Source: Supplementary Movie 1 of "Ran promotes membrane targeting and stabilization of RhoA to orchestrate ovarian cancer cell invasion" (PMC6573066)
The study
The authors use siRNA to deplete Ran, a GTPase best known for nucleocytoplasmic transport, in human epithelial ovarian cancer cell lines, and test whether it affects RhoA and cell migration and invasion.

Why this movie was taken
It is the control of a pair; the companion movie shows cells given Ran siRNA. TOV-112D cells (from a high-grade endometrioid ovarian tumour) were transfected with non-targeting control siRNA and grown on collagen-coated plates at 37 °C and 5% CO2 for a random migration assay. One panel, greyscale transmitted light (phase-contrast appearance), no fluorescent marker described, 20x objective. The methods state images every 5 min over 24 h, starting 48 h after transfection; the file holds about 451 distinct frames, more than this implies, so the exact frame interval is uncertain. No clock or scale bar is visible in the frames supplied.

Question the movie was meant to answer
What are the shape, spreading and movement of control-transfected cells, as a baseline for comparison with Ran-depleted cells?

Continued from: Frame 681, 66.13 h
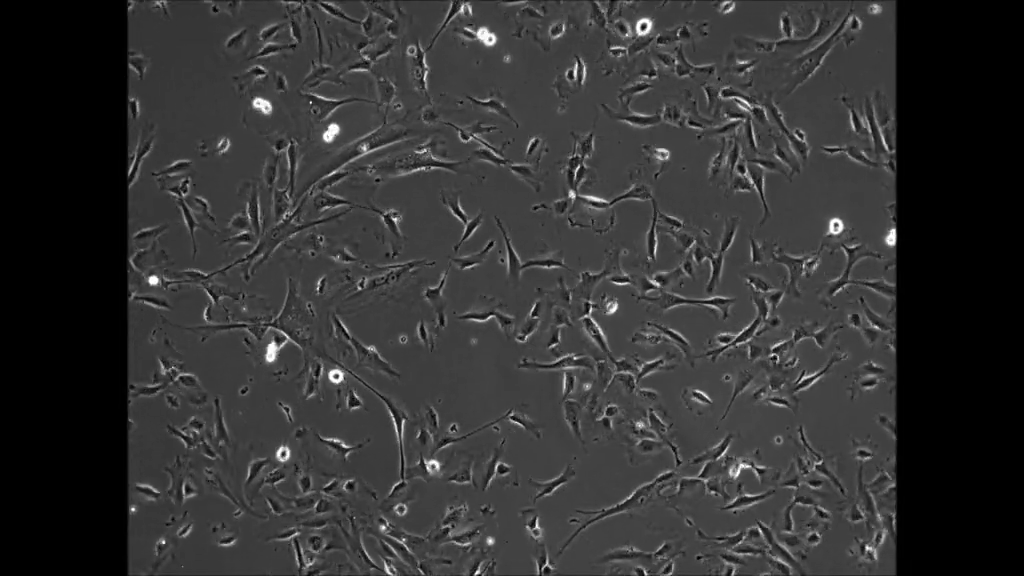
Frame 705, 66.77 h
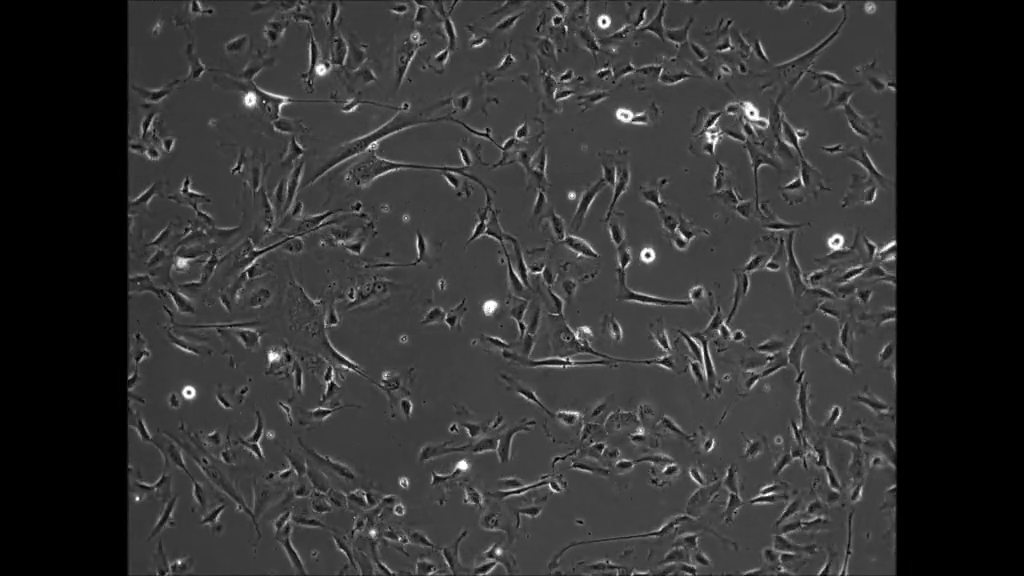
The giant cell gives up its long process. It keeps a bent, tapering arm and thin distal extension until 66.56 h; by 66.61–66.67 h the outer part is gone and the remaining arm is short, while the body stays broad, flat and nearly in place. The far adhesions probably failed under contractile tension, although part of the tip may have been a small neighbour moving off. A second arm, on the opposite side, still holds it.

Above it, the curved bundle opens. One spindle shifts its nucleus-bearing body back and draws a long arm out behind, so alignment lasted only about an hour.

Division continues, but daughters re-adhere at different rates. Of two spheres at lower left, one is a doublet by 66.35 h and re-spread by 66.56 h; the other, near the giant cell's arm, is a doublet at about the same time but still compact at 66.61 h. A doublet pressed against the giant cell also stays compact. In the upper-right cluster, rounding by 66.45 h leads to a doublet at 66.67 h, while a tailed neighbour keeps its long process throughout. The long-lived round cell is unchanged.

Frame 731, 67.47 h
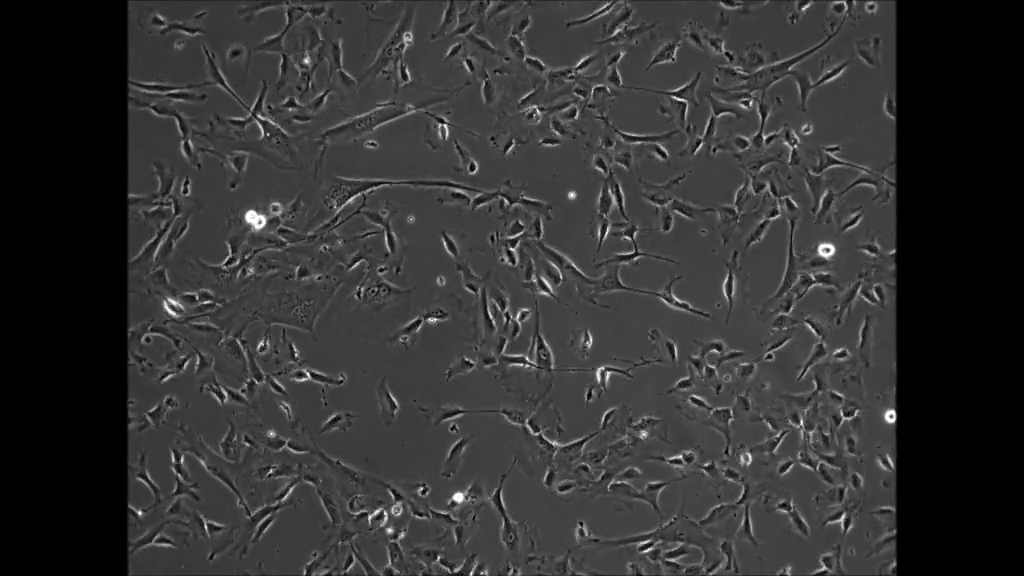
The control cells complete another group of divisions and put the daughters straight back into migration. The sphere in open collagen right of centre becomes irregular at 67.01–67.12 h, and by 67.23 h elongated cells occupy its site; by 67.36 h they have branched processes. Re-adhesion and new polarity therefore follow rounding almost at once. A doublet in the upper-right cluster flattens too. At left, a larger cell rounds by 67.23 h and is a doublet by 67.47 h, so division is probably not confined to small cells. The long-lived round cell remains unchanged.

The giant cell draws in the rest of its arm by about 67.1 h, then spreads as a flat polygon with taut edges, suggesting contractile tension, plausibly RhoA–myosin dependent, shared among several adhesions. It has lost its single axis and barely travels.

Above it, the upper spindle loses its curved end and shortens, while the lower one straightens its long arm as its nucleus-bearing end moves away, as if under tension. The binucleate-looking neighbour stays put.

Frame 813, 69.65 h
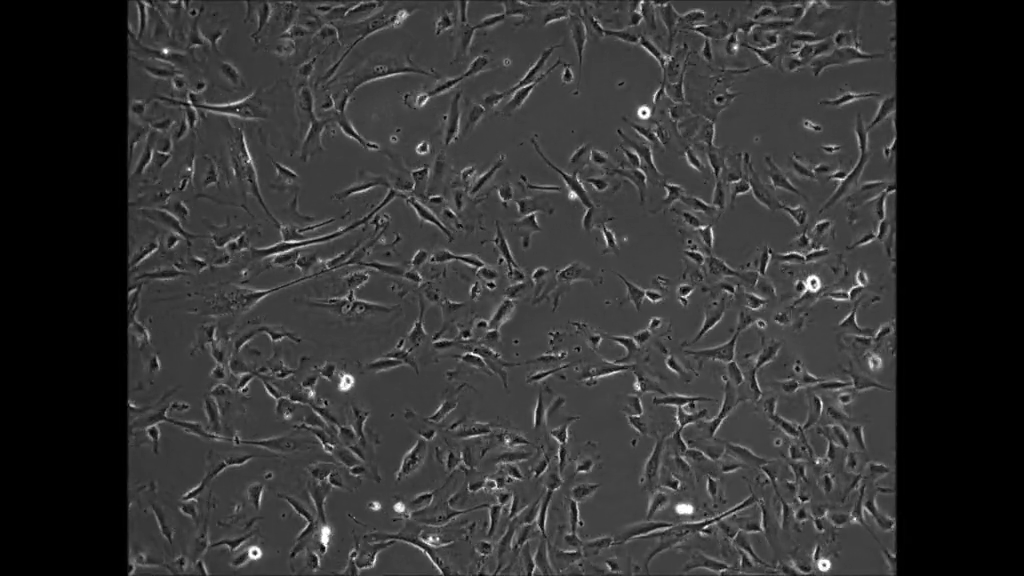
The large cells reorganise from separate shapes into a common axis. The giant cell gives up its taut polygon by about 68.5–68.9 h and becomes a long spindle, its body near its old site and a tapering arm reaching into a bundle of aligned neighbours. Contact guidance and tension focused along one axis, plausibly through RhoA–myosin, could explain this. Above it, the spindle with the long arm shortens by 67.84 h, spreads, and is probably the cell now elongated at a steep angle to its former axis, so polarity is rebuilt rather than kept. The binucleate cell narrows and creeps by two to three nuclear widths without changing front, slower than its neighbours but not immobile.

On the right, the branched strands break apart, and an end-to-end chain seen at 68.93 h is gone by 69.28 h, again showing reversible contacts. A sphere in open collagen at 68.93 h is a doublet at 69.28 h, with angular, spread cells there by 69.65 h, consistent with division. The long-lived round cell probably persists; a crossing cell obscures it for a frame at about 69.3 h, and a sphere reappears at the same spot.

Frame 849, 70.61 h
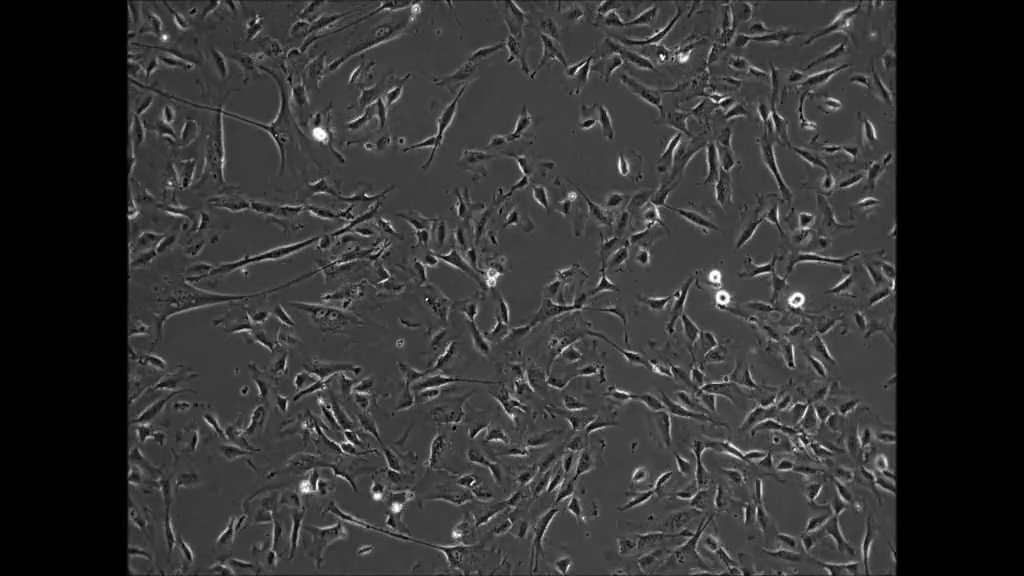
The cells run through more divisions while the large ones move their bodies and leave thin arms behind. In the crowded lower right, an angular, bright cell at 69.81 h is a sphere at 69.97 h, a doublet at 70.13 h, irregular at 70.29 h, and replaced by flat cells by 70.45 h. A central sphere likewise becomes a doublet by 70.45 h and looks irregular by 70.61 h. On the right, one cell rounds by 70.19 h and the spindle beneath it rounds by about 70.5 h, so the two spheres there at 70.61 h are neighbours probably entering mitosis one after the other. The round cell beside them, probably the long-lived one, stays single.

The giant cell keeps its arm in the aligned bundle while its body shifts away and broadens into a fan with a concave edge, so this arm now probably trails. Above it, another large cell advances as a broad crescent, stretching a long, thin tail behind. Both suggest protrusion outrunning rear release. The binucleate cell keeps creeping slowly the same way.

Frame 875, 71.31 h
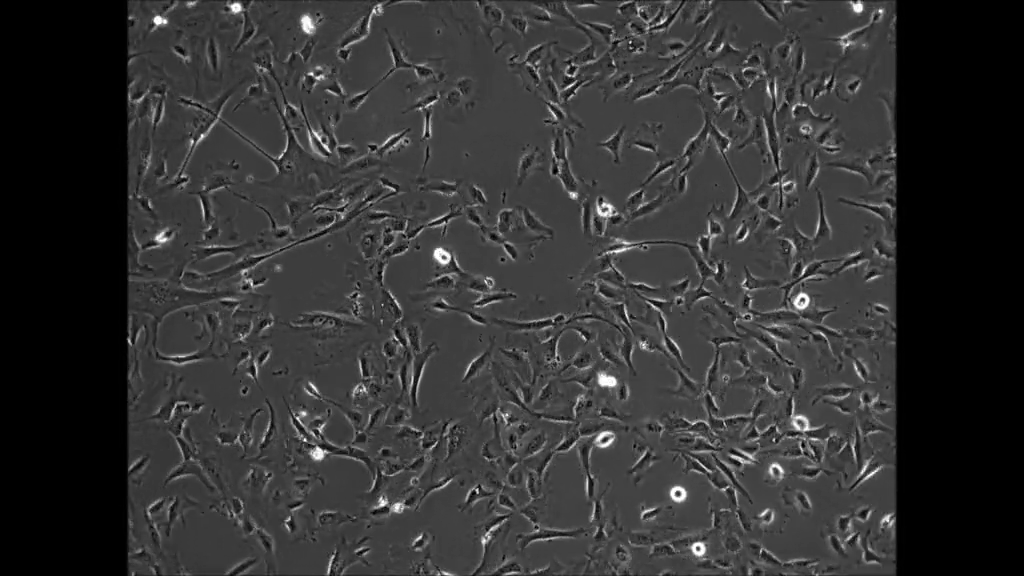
The cells complete another burst of divisions. On the right, the two neighbouring spheres divide almost together: by 70.72 h the lower one is a clear doublet and the upper one is elongating; both are irregular by 70.85–70.9 h, and flat cells occupy the area by about 71.07 h. Near the upper-left crescent cell and at the left edge, other spheres become doublets by 71.20 h and irregular by 71.31 h, again consistent with working cytokinesis. The probable long-lived round cell beside the original pair remains single, favouring arrest, weak attachment or death.

The two large cells begin the rear release that had lagged. The giant cell loses most of its arm into the aligned bundle while its body moves toward the left edge, broadening around a concave margin. The crescent cell's tail tip shifts inward as its front spreads and branches, the tail still taut and straight. Probably, actomyosin tension, plausibly RhoA-dependent, is overcoming the distal adhesions. The binucleate cell creeps on by about a nuclear width.

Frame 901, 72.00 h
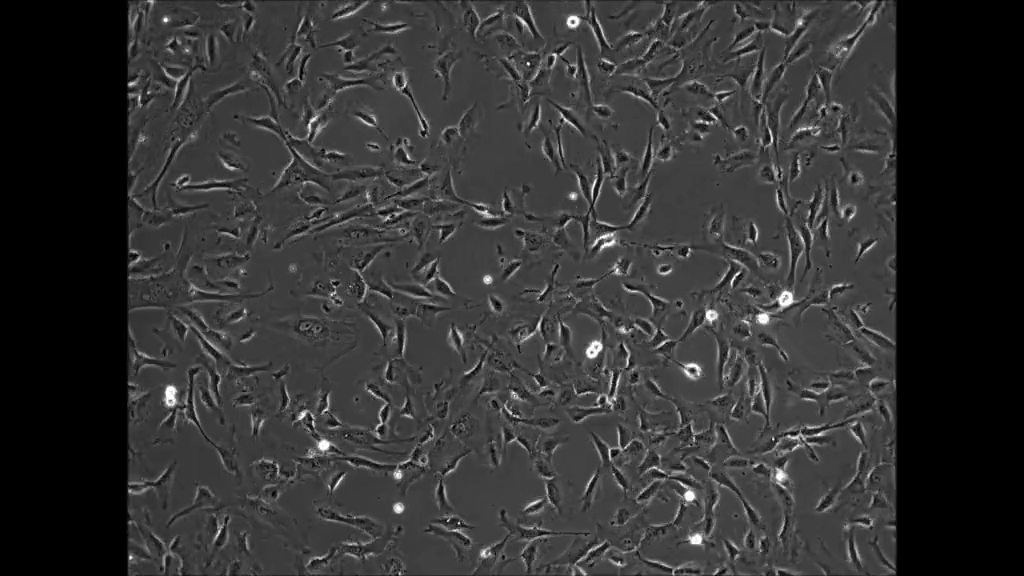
The control cells end the recording as they began, mobile, loosely connected and dividing, with open collagen still between them. A sphere near the upper right is a doublet by 71.68 h, irregular by 71.89 h and replaced by flat cells at 72.00 h. On the right, a long-tailed cell rounds by 71.52 h while keeping a thin process on the collagen, and is a doublet by 71.73 h. Spheres near the left edge and right of centre have just become doublets. Two neighbours of the probable long-lived round cell also round and pinch but are still compact at the end; they may re-adhere later, detach or die. The long-lived cell still does not flatten.

The crescent cell releases its rear abruptly. Its straight tail, about three small-cell lengths long, is intact at 71.41 h and one frame later has recoiled into a bright knob at the cell body. So fast a snap means the tail was under tension when its far adhesion failed; actomyosin, plausibly RhoA-dependent, is the likely source. The giant cell lets go of its lower arm and concave arc more gradually, by about 71.7 h, then extends a straight arm inward, rebuilding polarity. The binucleate cell creeps on, two nuclei visible, now about three small-cell lengths from its place at 63.57 h.

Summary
Control TOV-112D cells cycle between crawling and dividing, loosely connected on collagen. They extend processes, grip, move the body and later release the rear; other work assigns adhesion tension and rear release partly to RhoA–ROCK–myosin, which is not measured here. At 48 h most are spindle-shaped or triangular, with a few giant, thin cells. By 51 h they clearly move and exchange neighbours, and strands form and loosen within hours throughout. The central giant cell, with at least two nuclei, stretches around 57 h, rounds by 57.9 h, becomes three-lobed at 58.3 h and parts into two flat cells at 59.9 h. Throughout, small cells pass from sphere to doublet to re-spread cells, most often after 62 h, suggesting working cytokinesis; rounding typically lasts about half a nominal hour. Large cells repeatedly lose and rebuild their axis, with arms lagging and then retracting (66–72 h), once by recoil within a single frame. By 72 h cells cover roughly three-quarters of the field, up from a bit under half, probably mainly through division, yet remain mesenchymal, with gaps. Times are nominal: 451 frames at 5 min would be about 37 h.

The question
The movie answers this clearly by eye for the control. These cells are well spread, mostly elongated or branched, and highly variable in size (48.00, 57.17 and 63.57 h). They migrate individually or in transient strands, without a persistent shared direction; polarity reverses or is rebuilt within hours (63.57–67.47 h). Most rounding is brief and followed by re-spreading. At 72.00 h the cells remain spread and elongated despite crowding. They move fast for the sampling: their arrangement is almost unrelated to itself ten frames later (correlation about 0.05). In the Ran siRNA companion, the cells stay clumped, with thin, bright processes, and the same measure is about 0.4, so they rearrange far more slowly per frame. That comparison rests on one field each, unmatched contrast and uncertain intervals. Single-cell speed and persistence were not measured, and nothing here shows RhoA's part; that needs activity assays.

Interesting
First, a giant cell with at least two nuclei probably divided, perhaps abnormally (57.17–60.05 h). It showed about three lobes that partly merged, then parted into two motile cells with speckled nuclear areas. Binucleate cells elsewhere can divide in a multipolar way, sometimes incompletely (PMC5355243). Confidence is moderate for division, low for multipolarity. Test with H2B-fluorophore and centrosome imaging, lineage tracking and DNA content.

Second, a thin, binucleate cell barely moved until about 66 h, then crept about three small-cell lengths in one direction by 72 h, without the large reshaping of its neighbours. Failed cytokinesis or fusion could produce it, and its large adhesive area might slow it. Confidence is high for two nuclei, low for cause. Test with membrane and nuclear markers, paxillin imaging and speed compared with nuclear number.

Third, one round cell on the right, apparently the same one from about 52.5 h to the end, never visibly flattened or divided, although neighbours touching it did both. Mitotic arrest, weak adhesion or death could explain it; confidence is fairly good for identity, apart from brief crowding near 59.7 and 69.3 h, and low for cause. Test with H2B and a caspase reporter, including untransfected cells to check for transfection stress.

